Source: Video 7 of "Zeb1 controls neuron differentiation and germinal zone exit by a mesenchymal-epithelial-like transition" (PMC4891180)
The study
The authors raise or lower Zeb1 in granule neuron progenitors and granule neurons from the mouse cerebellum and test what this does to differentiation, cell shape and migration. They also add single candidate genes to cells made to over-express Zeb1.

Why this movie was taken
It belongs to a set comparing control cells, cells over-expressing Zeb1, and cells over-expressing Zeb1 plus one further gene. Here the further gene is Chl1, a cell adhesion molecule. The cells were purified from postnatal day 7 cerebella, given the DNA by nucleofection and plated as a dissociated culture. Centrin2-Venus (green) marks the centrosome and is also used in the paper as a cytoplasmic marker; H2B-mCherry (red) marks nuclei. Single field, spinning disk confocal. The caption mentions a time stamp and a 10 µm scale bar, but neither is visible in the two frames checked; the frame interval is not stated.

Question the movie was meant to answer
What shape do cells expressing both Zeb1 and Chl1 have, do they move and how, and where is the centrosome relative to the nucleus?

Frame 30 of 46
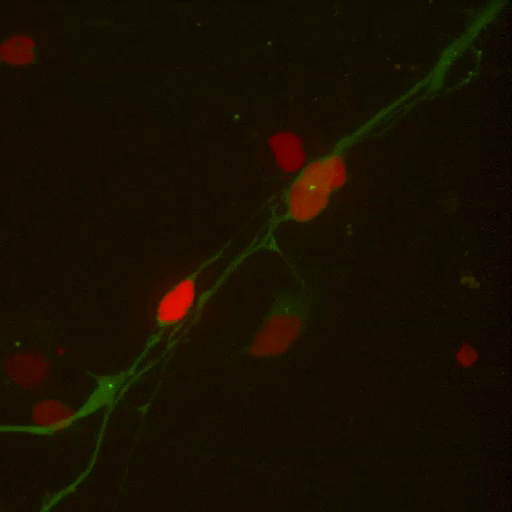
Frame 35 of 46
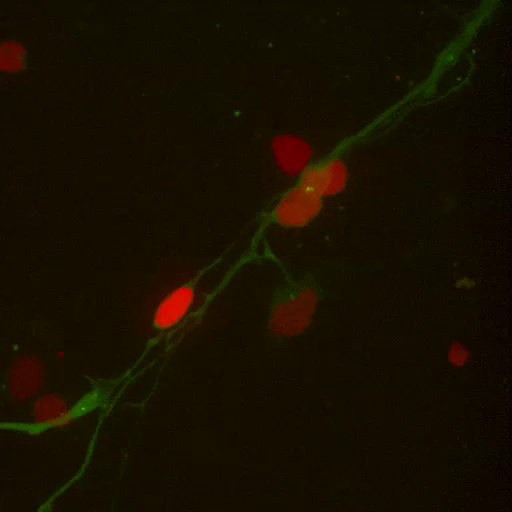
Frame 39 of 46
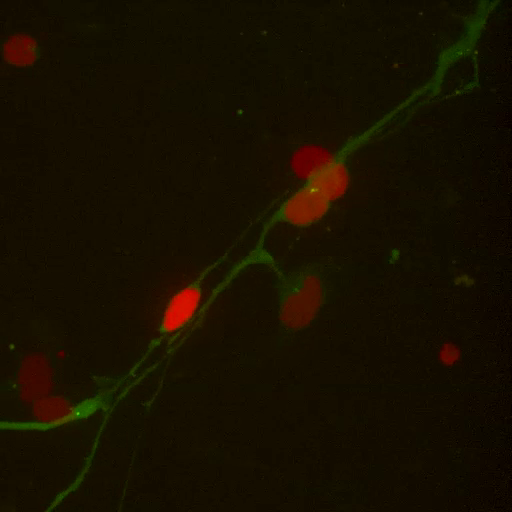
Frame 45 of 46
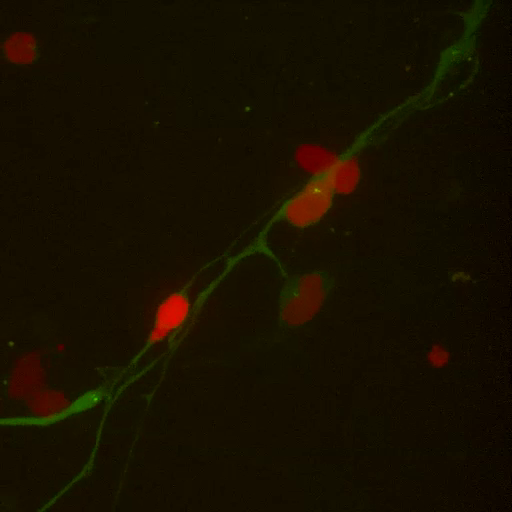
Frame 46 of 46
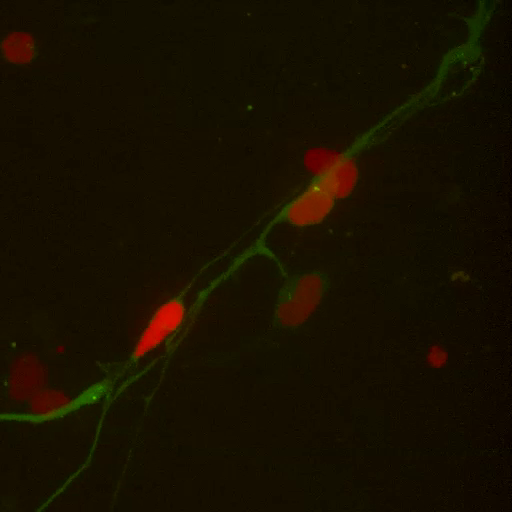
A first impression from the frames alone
The nucleus rounds up, then abruptly squeezes a lobe through the neck of its own process. Seen: an elongated nucleus shortens and rounds between frames 39 and 44, a small lobe appears in front at frame 45, and a long teardrop replaces it at frame 46. No wall or pore is visible, so the narrow opening is probably the cell's own process. Inference: rear contraction may load the nucleus against a stiff neck before it gives way, so entry behaves like a threshold rather than a smooth glide. The order (rear first, front last) argues against pure pulling at the start, while the later stretching suggests pulling as well. Severe deformation could stress the envelope or DNA, as known from confined migration in other cells.

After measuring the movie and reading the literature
A neuron's nucleus enters its thin process suddenly
In one migrating cerebellar neuron (1 event, none like it in four sister movies) the nucleus shortened, then in the last two frames pushed a narrow tongue into what is probably its own thin leading process and became a long teardrop; this is most likely the known jump of the nucleus, cut off by the end of the movie.

A granule neuron moves by sending its centrosome into the leading process and then hauling the nucleus after it. The finding concerns one nucleus in the last frames of Video 7. It is 1 event; none of four sister movies shows the same shape, and no test of force, myosin or later passage can be made.

What is seen is real. The nucleus averaged 47 px long for 39 frames, shortened to 41-45 px over frames 40-44, put out a narrow lobe at frame 45, and was a 65 px teardrop at frame 46. The lobe was 10-13 px wide against 27 px for the body. It lay along a thin green process and reached a bead that had not moved in the preceding frames, so stage drift cannot explain it. Area and integrated red rose at frame 46, so a focus or flattening change may add to that frame. If the sister movies' scale and clock apply, the front advanced about 2.6 and then 4.5 µm in two-minute steps.

The interpretation is partly supported. The opening is probably the cell's own process, 3-8 px wide beforehand. The claim that the rear loads the nucleus until a stiff neck yields is untested. In the largest shortening step both ends came inward. The nucleus was nearly as short at frames 1-5 without entering, and its rear advanced almost as far at frames 29-32, again without entry.

I favour the ordinary nuclear jump, at about 70% for this cell, with evidence against it. A centrosomal spot lies ahead, but mostly 80-150 px ahead; it went far forward earlier without the nucleus following, and it moved back before entry (imperfect tracking, and ownership of the spot is inferred). The nucleus had been drifting backward. The near process did not widen first, as published work describes.

Among the sister movies, Video 6 has an abrupt jump (1 of 4), with the nucleus entering a thick process as a smooth oval. Videos 3 and 5 show slower advances, and Video 4 none that is directed. Elongation as strong as the teardrop's occurs in Videos 3 and 6; the lobe is what is unusual.

The paper reports restored two-stroke nucleokinesis, and in what I read not the nuclear shape. The nearest opened review already describes nuclear deformation in constrictions and front-placed myosin in granule cells. What is left as new is one entry into an undilated process. Envelope or DNA damage was not testable.

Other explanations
1. Rear actomyosin loads the nucleus against a stiff neck until it yields (first reader). About 15%. For: the largest length drop comes just before entry; rear net +10.9 px against front +4.2; the process stayed thin until entry. Against: 2 earlier periods of similar shape or rear advance without entry; granule cells reported not to accumulate F-actin at the rear. At about 2 min per frame a yield and a fast glide look the same. Untested.
2. Outside obstacle: the parallel fibre of another cell beside the process pinches the nucleus. About 8%. For: the fibre runs alongside, and faint green lies on one flank of the teardrop at frame 46. Against: the lobe lies along the thin process and has no sharp waist at a crossing.
3. Artefact, overlapping second nucleus, nuclear rupture or cell death. About 7%. For: area and integrated red rise at frame 46; the movie ends there. Against: no second nucleus nearby before, continuous outline, integrated red nearly unchanged at frame 45. No rupture marker, so rupture is untested.
Compatible with any of these: the rounding is an unrelated shape change, tilt or nuclear rotation (rotation is described as frequent in granule cells; width and orientation also vary). Against: a 4-SD drop lasting five frames.

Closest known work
Nearest opened: PMC7080992 (review; passages opened). It says the nucleus deforms extensively when passing through constrictions in brain tissue (citing Wu et al. 2018), describes granule cells pulled by myosin II in front of the nucleus on flat substrates and rear squeezing in other neurons, and raises lamins and DNA damage. Same: a migrating neuron's nucleus deforms and enters ahead. Left as new: in 1 cell, a shortening followed by a tongue into a process that had not widened beforehand.
PMC7490296 (review; passages opened): rear F-actin and nuclear squeezing precede nuclear movement in cortical interneurons (citing Martini and Valdeolmillos 2010); granule cells lack rear F-actin and use the proximal leading process. The first reader's mechanism is thus already published for another neuron type.
PMC4289176 (passages opened): granule neurons; the proximal leading process widens before the soma moves. Here the near part stayed thin until entry.
PMC5331215 (opened, searched for shape words): granule neuron nucleokinesis; no passage on nuclear shape found.
PMC11310688 (passages opened): dynein and kinesin-1 move granule cell nuclei, with rotation helping in narrow spaces.
PMC13661264 (not opened, abstract opening only): confinement-driven nuclear deformation in zebrafish neural crest.
The primary papers by Wu et al. 2018 and Martini and Valdeolmillos 2010 were not opened.

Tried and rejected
Drift correction by patch registration failed on the debris patch (jumps up to 30 px) and on moving cells; the stationary bead and whole-frame green shifts (about 2 px per frame at most) were used instead. An automatic elongation survey was rejected as evidence of repeats: the highest ratios in Video 6 (3.3) and Video 3 (2.9) equal or exceed the teardrop's 2.9, so elongation alone does not mark this event as exceptional; those are spindle-shaped or possibly overlapping nuclei without a lobe. Pre-entry length in Video 6 could not be used because two nuclei are merged until frame 22. The spot track may switch between two spots (e.g. frames 5-9, 21, 23-24, 35-38) and is not reliable for frame-by-frame timing; the retreat at 38-42 rests on it.

